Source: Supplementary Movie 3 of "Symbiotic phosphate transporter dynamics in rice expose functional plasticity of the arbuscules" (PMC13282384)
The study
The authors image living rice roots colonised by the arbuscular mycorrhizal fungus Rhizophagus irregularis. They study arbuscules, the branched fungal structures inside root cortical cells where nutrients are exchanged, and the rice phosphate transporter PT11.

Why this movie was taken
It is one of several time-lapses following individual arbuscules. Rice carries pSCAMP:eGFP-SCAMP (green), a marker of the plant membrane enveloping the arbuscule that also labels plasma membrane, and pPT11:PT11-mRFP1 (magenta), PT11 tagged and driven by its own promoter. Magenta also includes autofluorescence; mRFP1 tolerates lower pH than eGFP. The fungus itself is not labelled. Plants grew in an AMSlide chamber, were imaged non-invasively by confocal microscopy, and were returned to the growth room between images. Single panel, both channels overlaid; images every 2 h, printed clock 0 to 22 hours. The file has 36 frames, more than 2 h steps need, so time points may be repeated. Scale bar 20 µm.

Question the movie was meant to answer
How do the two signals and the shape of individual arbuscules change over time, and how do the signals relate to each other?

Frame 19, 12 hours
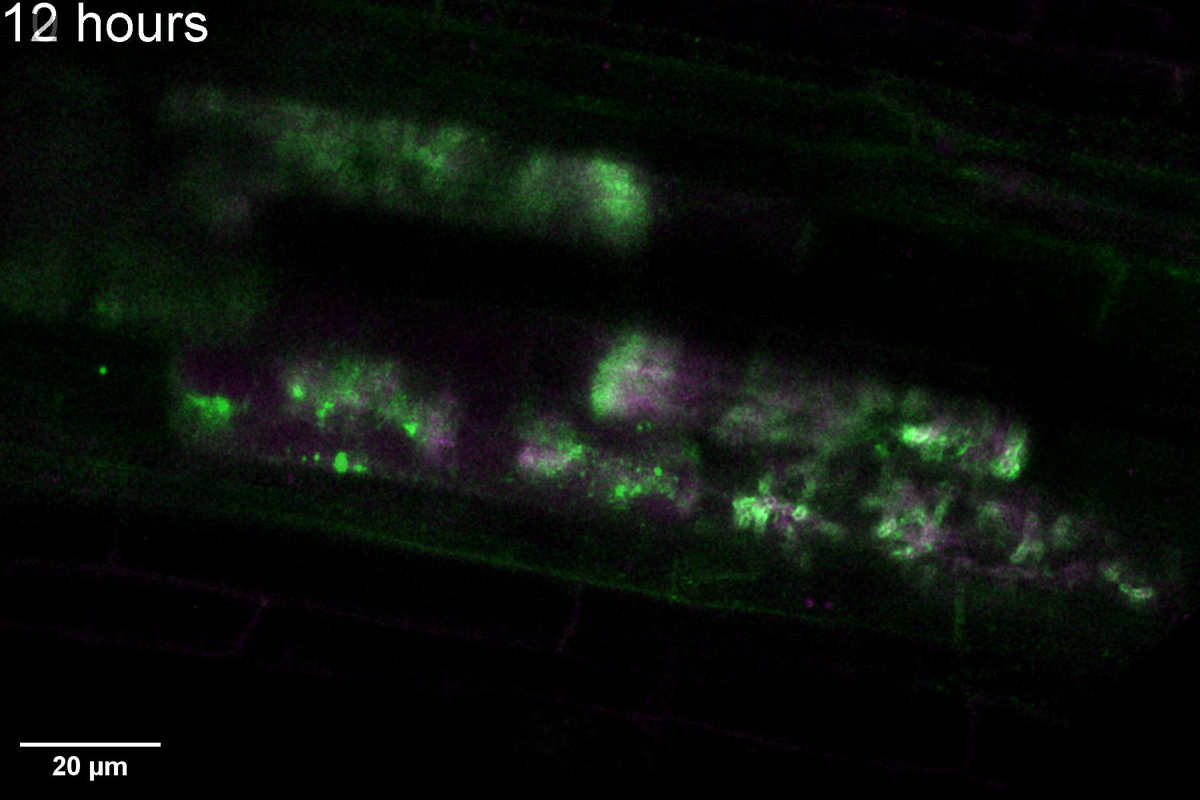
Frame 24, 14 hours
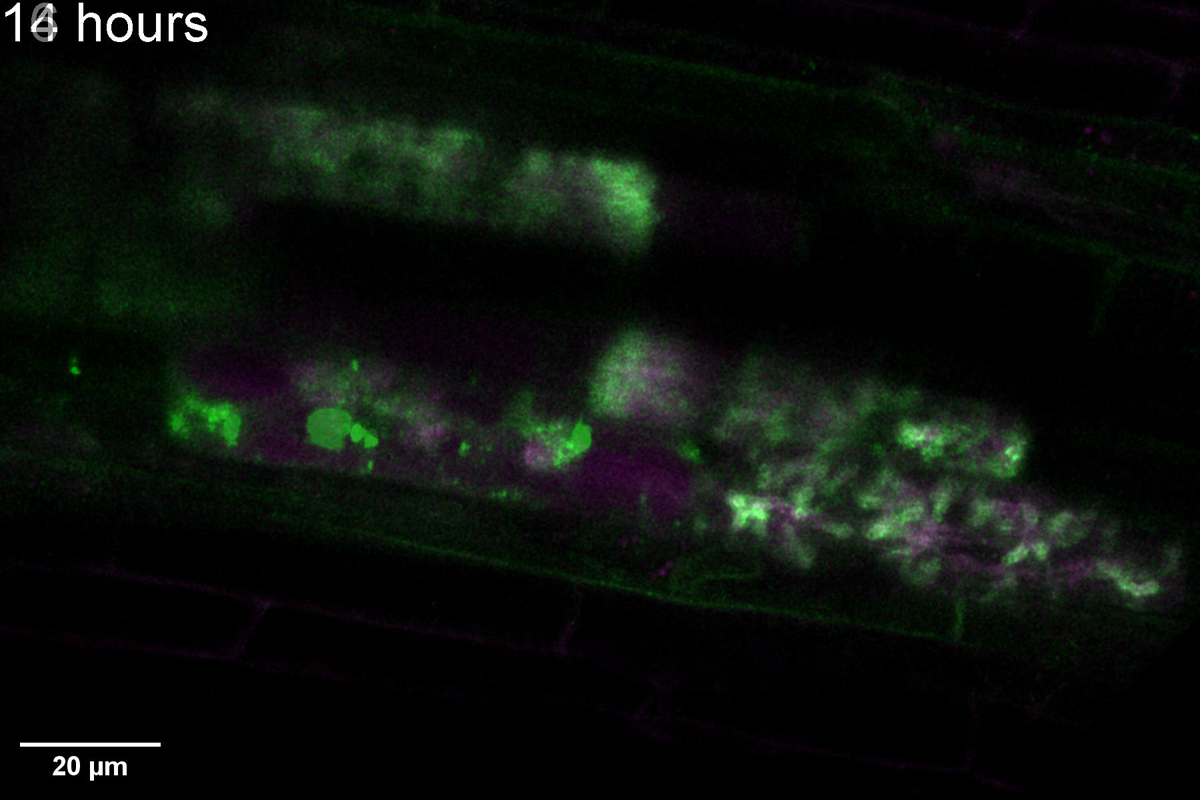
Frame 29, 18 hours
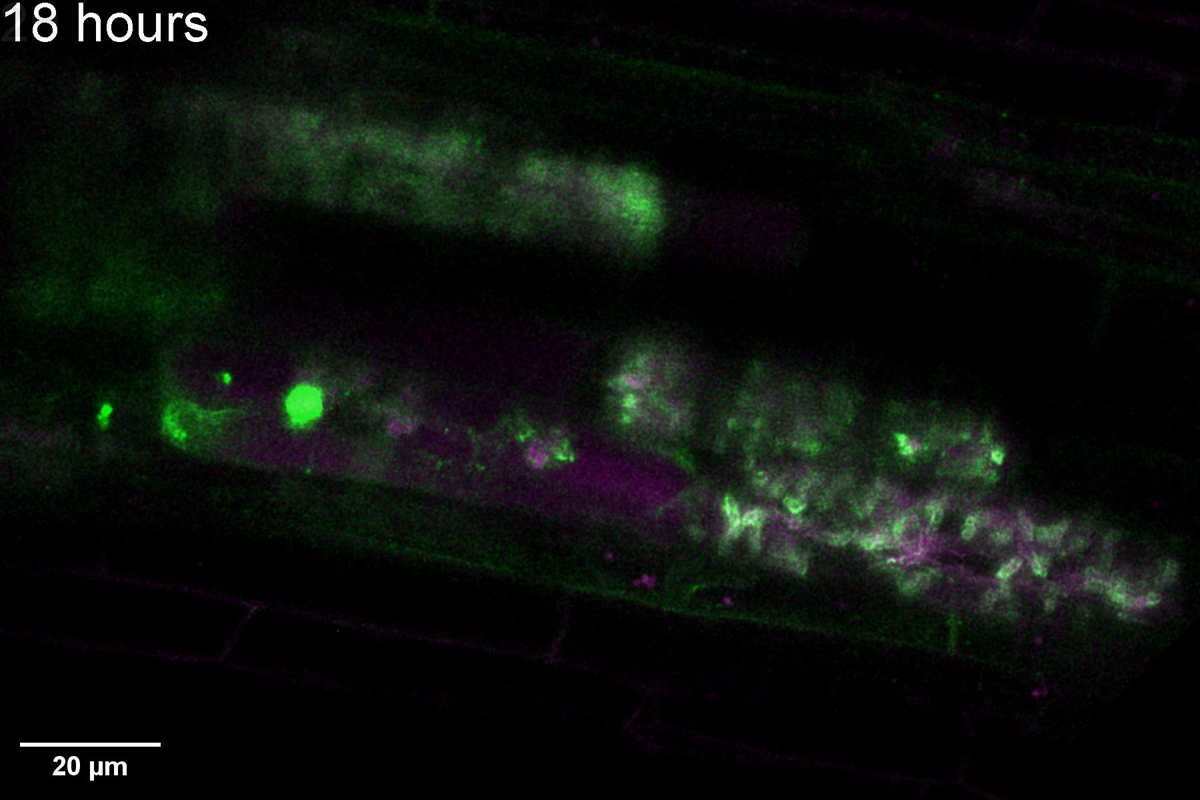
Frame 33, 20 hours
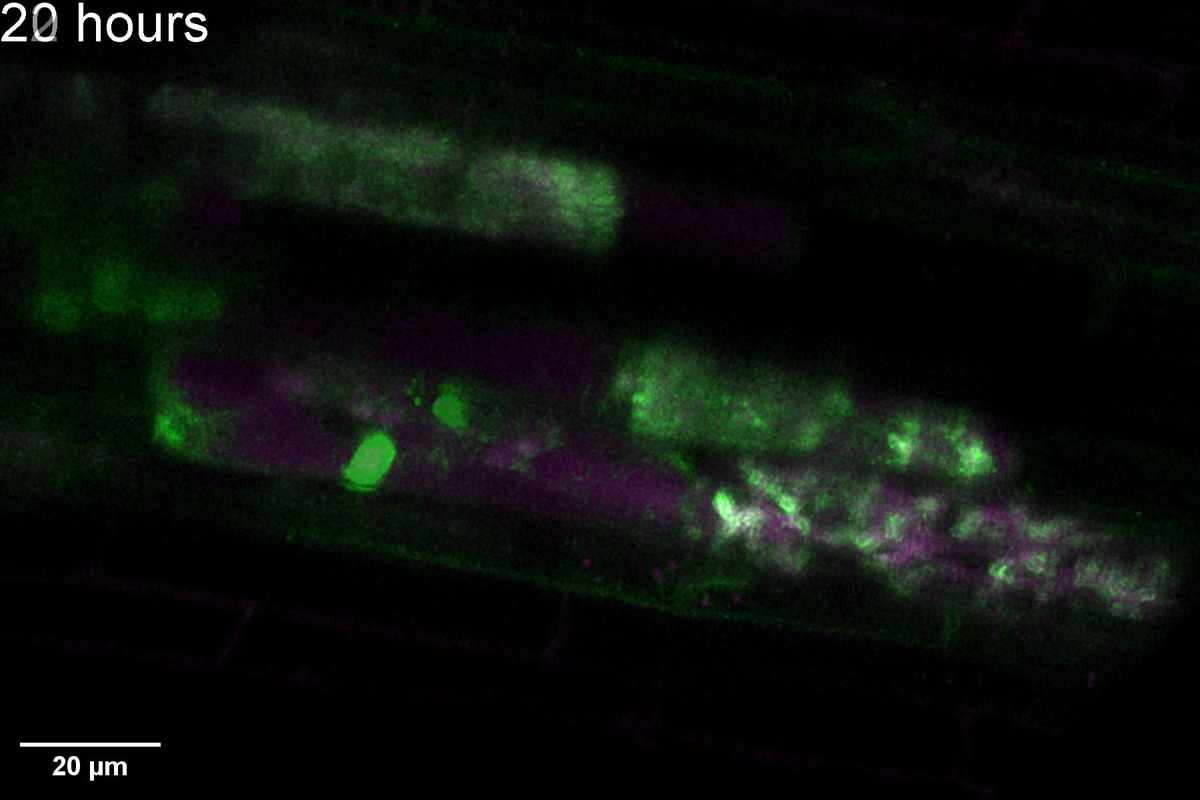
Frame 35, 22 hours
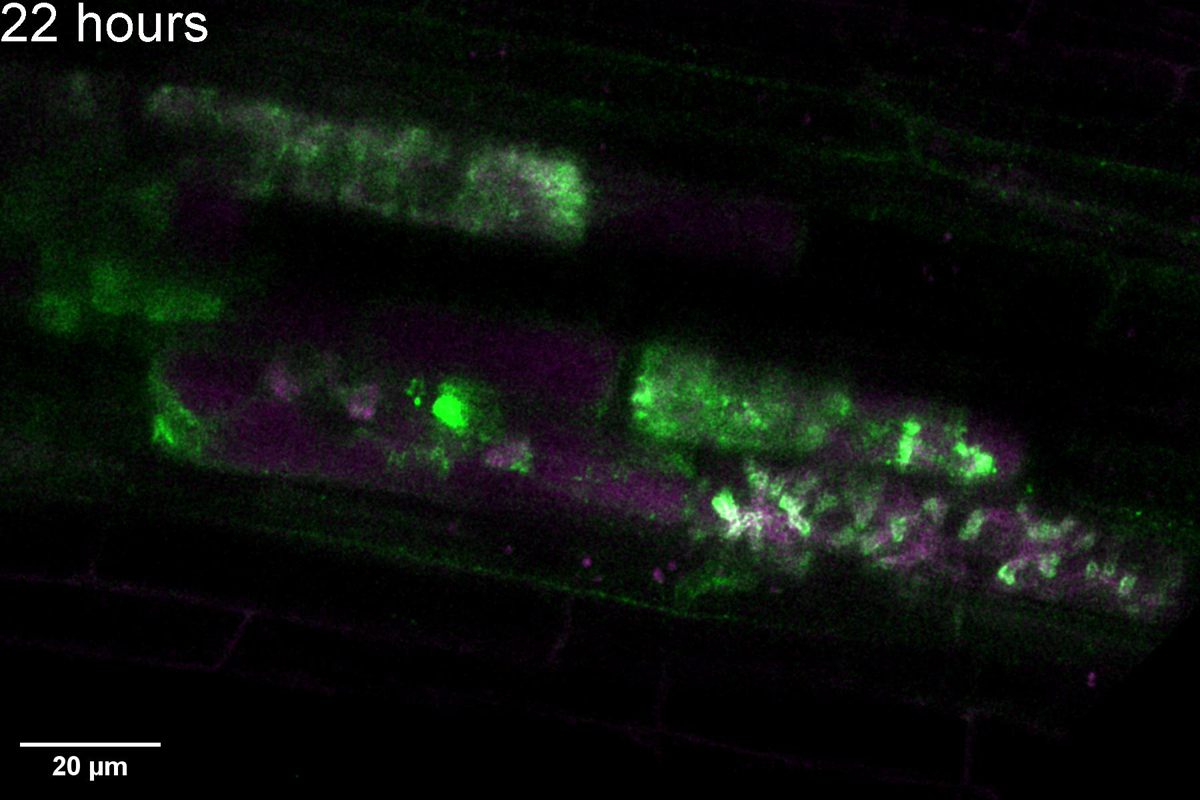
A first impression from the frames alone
One large, solid, mobile SCAMP body with almost no PT11 signal forms after collapse and persists for hours. Seen: smaller SCAMP bodies at 14 h are followed at 16 h by one uniform body about 6 µm across. It is angular at 16-18 h, elongated at 20 h, and rounder at 22 h with a hazy SCAMP halo and specks. It sits in a different place at each later time point. Inference: even, bright eGFP implies a non-acidic interior, so this is unlikely to be debris free in a lytic vacuole. It could be packed periarbuscular membrane, trapped cytoplasm, an endosomal aggregate, or the nucleus filled with cleaved eGFP and relocating as the arbuscule is cleared. Uniform filling, size and the late halo keep the nucleus option alive; the smaller precursor bodies argue against it. A discrete post-collapse body would be a new stage of clearance.

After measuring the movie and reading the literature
Known membrane spots sometimes become one large body
After a fungal feeding structure collapses in a rice root cell, known mobile spots of a plant membrane marker give way in 4 of 17 measured collapsing cells to one compact body about 3-7 micrometres wide; whether the spots merge to form it was not seen.

The first reader saw a bright body carrying the plant membrane marker SCAMP appear after an arbuscule collapsed, move and persist. The body is real but mostly ordinary. What it is made of and how it forms cannot be tested here: images are 2 h apart, projected and clipped, with no organelle marker.

In Movie 3 the body covers 33, 28, 41 and 25 µm2 at 16, 18, 20 and 22 h and lies 5, 13 and 14 µm from its previous position, while neighbouring tissue shifts by at most about 1.4 µm. That it is the same body each time is inferred. Two descriptions fail. 'Uniform' cannot be judged, because the green core sits on a ceiling at every time point, as clipping would give. 'Almost no PT11' fits 22 h, but a red spot lies inside it at 20 h.

How general is it? I measured 17 collapsing cells in Movies 2-6. One compact body dominated the bright signal at two or more times in 4 of 17: the Movie 3 cell and three in Movie 6. Thirteen did not meet this, including both cells in Movie 2, both in Movie 5 and all seven in Movie 4, though follow-up was short for some. It is therefore not a general stage.

Do spots merge into it? In Movie 3 pieces fall from 12 to 3 and the largest share rises from 29 to 94% between 12 and 20 h. Other cells are less clean. In one Movie 6 cell the dominant component at 40 h is irregular (solidity 0.61) and becomes compact only at 46 h; in another dominance is lost at 44 h; in a third the number falls without the body growing. Loss of other spots is an alternative.

The nucleus is unlikely but not excluded. Free eGFP does fill nuclei brightly in Fig. S7. Against it, dark voids persist beside the green bodies, and the paper's nuclear reporter shows nuclei not filled with green in collapsed-arbuscule cells.

Much is already published. The source names SCAMP spots at late collapse. The AMSlide paper, with the same reporter, describes punctae that appear during collapse and are highly mobile, with no recovery 4 h after bleaching, hence a stable, unreplenished pool; it also notes smaller mobile bodies in young-arbuscule cells, as in Movie 4 here. What remains is narrow: in a minority of cells the spots give way to one large body. The original Kobae and Fujiwara paper and the AMSlide movies were not seen and may show it. Unclipped z slices every few minutes, with nuclear and endosomal markers, would decide.

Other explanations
(1) One spot SURVIVES or comes into view while others are lost, with no merger: about 15%. For: lower Movie 6 cell above. Against: in Movie 3 the 33-41 µm2 body exceeds the largest earlier piece (19 µm2 at 14 h), though clipping and projection weaken this.
(2) PIECE OF COLLAPSED ARBUSCULE or trapped cytoplasm wrapped in membrane: about 10%. For: red spot inside at 20 h, red core in Movie 6. Clipping hides shell versus solid.
(3) NUCLEUS with cleaved eGFP: about 8%. For: Fig. S7Cii shows free eGFP giving a bright solid nucleus with a cytoplasmic haze, similar to the 22 h look. Against: dark voids, taken as nuclei, stay unfilled in Movie 5 to 52 h and beside the green bodies in Movie 6 and Movie 3; Fig. 2A iv-v shows TurboRFP nuclei not filled by green; several bodies precede the one.
(4) LONG-STANDING BODY moved into focus: about 4%. Fig. S9 says projections, but stack limits are unknown.
(5) AUTOFLUORESCENCE: about 3%. The autofluorescent mass is magenta and distinct from spots in Fig. 1Bv; no reporter-free movie.
Caution: SCAMP bodies are not confined to collapse. Movie 4 has bright mobile ones before cells fill, and PMC11808451 reports smaller mobile bodies in young-arbuscule cells.

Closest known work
PMC11808451 (AMSlide paper; opened), nearest: same rice eGFP-SCAMP line and chamber. It reports 'indicative SCAMP punctae' in collapsed cells, highly mobile punctae at 1-min imaging, punctae appearing as branches withdraw over 12 h, smaller mobile bodies in young-arbuscule cells, and no recovery after bleaching at 4 h, read as a stable pool. Same: the marker, spots, mobility, appearance at collapse, persistence. Different and left as new: reduction to one dominant compact body of up to about 6-7 µm in 4 of 17 cells. Its figures and movies were not viewed, and could contain it.
PMC13282384 (source; opened): spots as a static late-collapse feature.
Kobae & Fujiwara, source ref 22 (original reporter paper): not returned by the searches, not read; may describe the spots' fate.
PMC6224560 (opened by keyword): one reference-list hit only, nothing on spots.
PMC6934022 (abstract opening only): endocytosis during interface assembly, not collapse.

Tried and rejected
Uniform fill as evidence for a solid, non-acidic body: rejected, clipped. Stage drift: rejected. Cross-fade: explains double images only. A new universal clearance stage: rejected by 4 of 17. Mobility and persistence as new: rejected, known from PMC11808451. My first reading of 28 to 93% in Movie 6 iii as spots becoming one compact body by 40 h: withdrawn, because solidity is 0.61 then. My first lag of 8-14 h: widened to about 4-20 h. Strict whole-frame detector: large bodies in Movies 3 and 6, single 5-6.5 µm2 hits in Movies 2 and 4, none in 5; it missed visible Movie 6 bodies.

